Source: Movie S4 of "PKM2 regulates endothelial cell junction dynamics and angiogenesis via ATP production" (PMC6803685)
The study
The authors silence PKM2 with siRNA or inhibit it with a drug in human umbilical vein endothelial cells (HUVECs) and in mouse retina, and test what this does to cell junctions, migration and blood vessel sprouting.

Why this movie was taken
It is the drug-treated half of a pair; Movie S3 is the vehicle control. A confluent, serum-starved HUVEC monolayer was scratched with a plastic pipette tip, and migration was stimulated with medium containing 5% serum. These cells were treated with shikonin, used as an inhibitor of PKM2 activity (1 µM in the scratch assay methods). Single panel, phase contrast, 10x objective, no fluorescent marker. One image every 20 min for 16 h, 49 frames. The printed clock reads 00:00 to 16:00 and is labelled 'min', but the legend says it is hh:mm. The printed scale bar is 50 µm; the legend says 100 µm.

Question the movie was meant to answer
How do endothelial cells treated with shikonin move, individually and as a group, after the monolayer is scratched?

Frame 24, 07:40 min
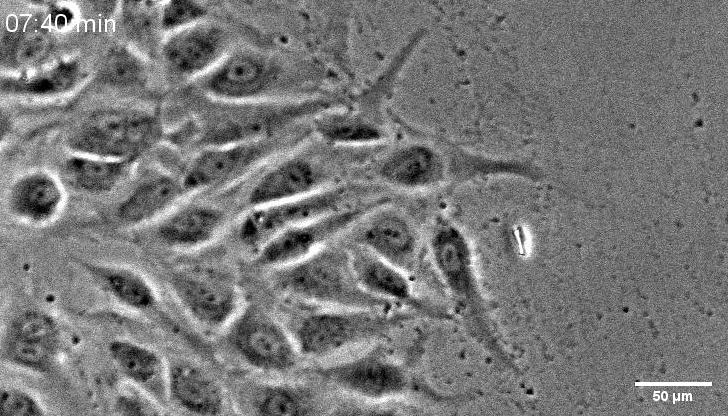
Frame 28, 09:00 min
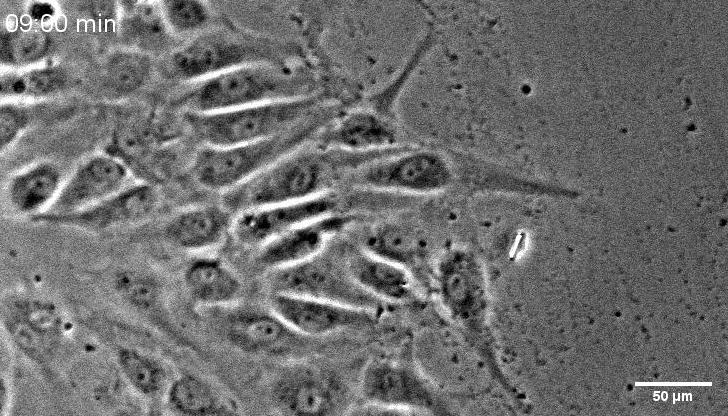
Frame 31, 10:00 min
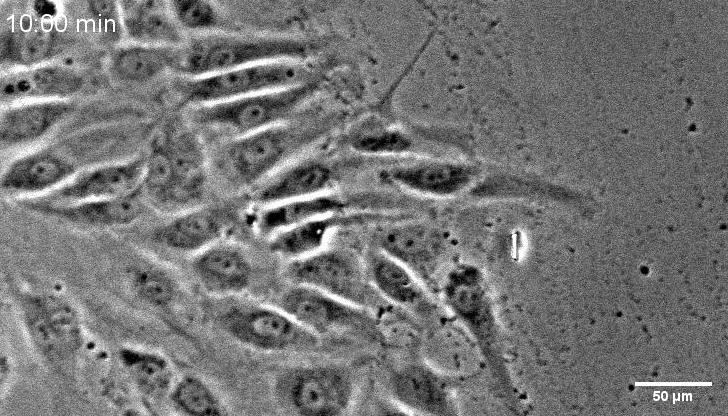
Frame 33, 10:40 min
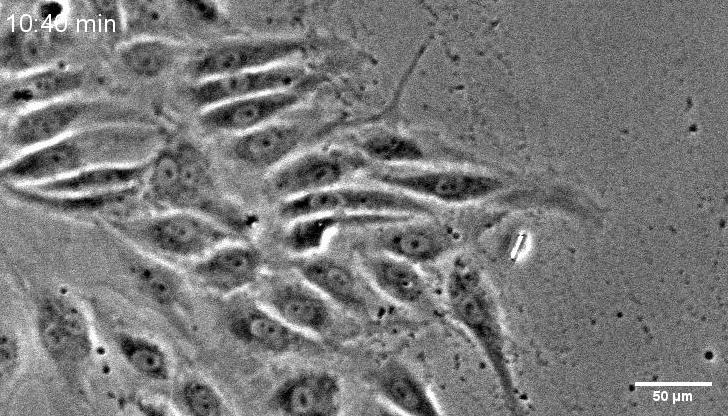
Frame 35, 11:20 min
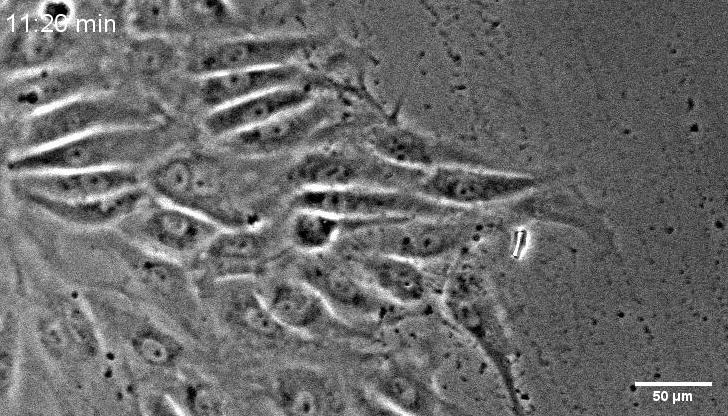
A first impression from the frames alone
A cell seems to leave its granules at a fixed rear anchor, and a neighbour then spreads over them. Seen in frames: from about 07:40 the granule cluster at this cell's rear hardly moves in the field. Around 10:00 a bright space separates it from the contracting body, and by 10:20-10:40 it is isolated. It stays almost at the same spot until about 15:20 while the binucleate cell comes to surround or overlap it, and it shifts slightly by 16:00. This weakens the earlier note that the granules simply travel with their cell. Known: migrating cells can shed membrane, retraction fibres or migrasomes at sticky rear adhesions, and endothelial cells can take up particles. Inference: the cell's rear was pinned at this site and left a deposit when it released. The neighbour may be crawling over the deposit or beginning to take it up. Transfer of cell-derived material between endothelial cells would be worth knowing about, but plain scratch debris stuck to the dish is the main alternative.

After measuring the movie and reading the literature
Moving cell slides past a stuck speck
In one film, one speck lying among moving blood-vessel cells settled at one spot about two hours in; one cell slid forward past it, and a second cell with two nuclei then spread around it without visibly moving it.

This is one event in one movie. What the speck is made of, and whether it lies under, on or inside a cell, cannot be tested in single-plane phase contrast.

The first reader's sequence is real: a speck stays still, a cell leaves it behind, and a binucleate cell comes to surround it. The proposed cause, a deposit made at a fixed rear anchor, fits the timing badly.

After drift correction on wound debris the speck is a vertical line in a position-time plot while cell features slope past it. It stays within about 1 px in frames 26-47, and its mean offset from four ground specks shifts only 0.6-1.3 px. The spot is empty in frames 1-5 and occupied from frame 6; the mass settles by about frame 8, 02:20. Frame 6 also carries a large stage jump, but ground controls remain in register across it.

For hours the speck lies ahead of or beside the nucleus. In frames 12-20 that cell itself barely advances, so early stillness is weak evidence; the later passage is the stronger test. The rear edge reaches the speck at about frames 28-30, the gap opens at 31, and the speck is alone by 33. One other granule moves on about 42 px. The tail thins towards the speck before release, so it may have stuck there briefly.

Staying put under cells is usual here: of specks first lying on bare dish, 6 of 9 later overrun were found in place, against 17% by chance and 9 of 11 never covered. The 3 missing ones mean that displacement, masking or uptake of some specks is possible.

The source is unresolved. A dark mass crosses between two cells around frames 4-5, but another mass remains in the upper cell afterwards, so I cannot tie the speck to the frame-1 blob. Debris carried by the sheet and material released by a cell both remain open.

The binucleate cell surrounds it from about frame 38. Its nucleolus shifts about 32-37 px without carrying the speck, so uptake is not shown, though not excluded. By 16:00 a further 0.7-1.7 px offset is near the error; the bright part also changes.

Of three other scratch movies, none has a clear repeat; control S1 has a debris mass that leaves a fixed fragment, so nothing points to shikonin. The source figures of this assay and the passages read do not mention it. HUVEC migrasomes and uptake are published. Interest is low.

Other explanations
(a) Rear anchored here and shed a deposit on release: about 12%. For: tail thins to the speck at frames 29-31, then the body moves off. Against: fixed for about 7 h before release while ahead of the nucleus. Temporary sticking of the tail to an existing speck is not excluded.
(b) Migrasome on a retraction fibre: about 3%. Against: present before retraction; no fibre network seen; about 8-10 px (5-7 µm at the printed scale) by eye with its bright part.
(c) Speck held inside or on successive cells and still only by coincidence: about 10%. For: the first cell's nucleus moved little in frames 12-20, so early stillness discriminates weakly. Against: both cells later move relative to it.
(a)-(c) and the best explanation sum to 100%.
Separate questions: made of cell material rather than outside debris, open, about 40%. Taken up by the binucleate cell by 16:00, about 10%: surrounded, with altered appearance at frames 48-49; against, it does not follow that cell's nucleus, but a stationary nucleus-independent phagosome cannot be excluded.
Registration artefact: unlikely. The speck appears at frame 6, the same frame as a 17-px stage jump, but ground controls at (376,304) and (388,133) stay in register across it.

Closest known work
Nearest: PMC12226421 (opened, passages): HUVECs release migrasomes on the dish and other HUVECs take up their content; same cell type and left-behind material, but marked vesicles at retraction fibres, whereas this unmarked speck was fixed ahead of the nucleus. PMC9023195 (opened, passages): migrasomes 0.5-3 µm, rear retraction fibres, uptake by neighbours; differs in size, timing and place. PMC4859537 (opened, passages): HUVECs internalise 2 µm beads; cites endothelial uptake of apoptotic particles; our speck is not shown inside. PMC5674152 (abstract only): integrins and migrasomes. What is left as new: nothing mechanistic, only one described event.

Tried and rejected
Drift as the cause of stillness: rejected. Present from the start like scratch debris: rejected, absent in frames 1-5. Tracing it back to the frame-1 blob: not secure, since a second mass remains in the upper cell. Wide-window centroids wandered several px because they mixed in cell granules; replaced by the dark-core peak, which in frames 6-14 still jumps between granules. Focus measure rose as cells entered the window, so it cannot explain frames 48-49. Uptake test by co-movement: none seen, weak test.

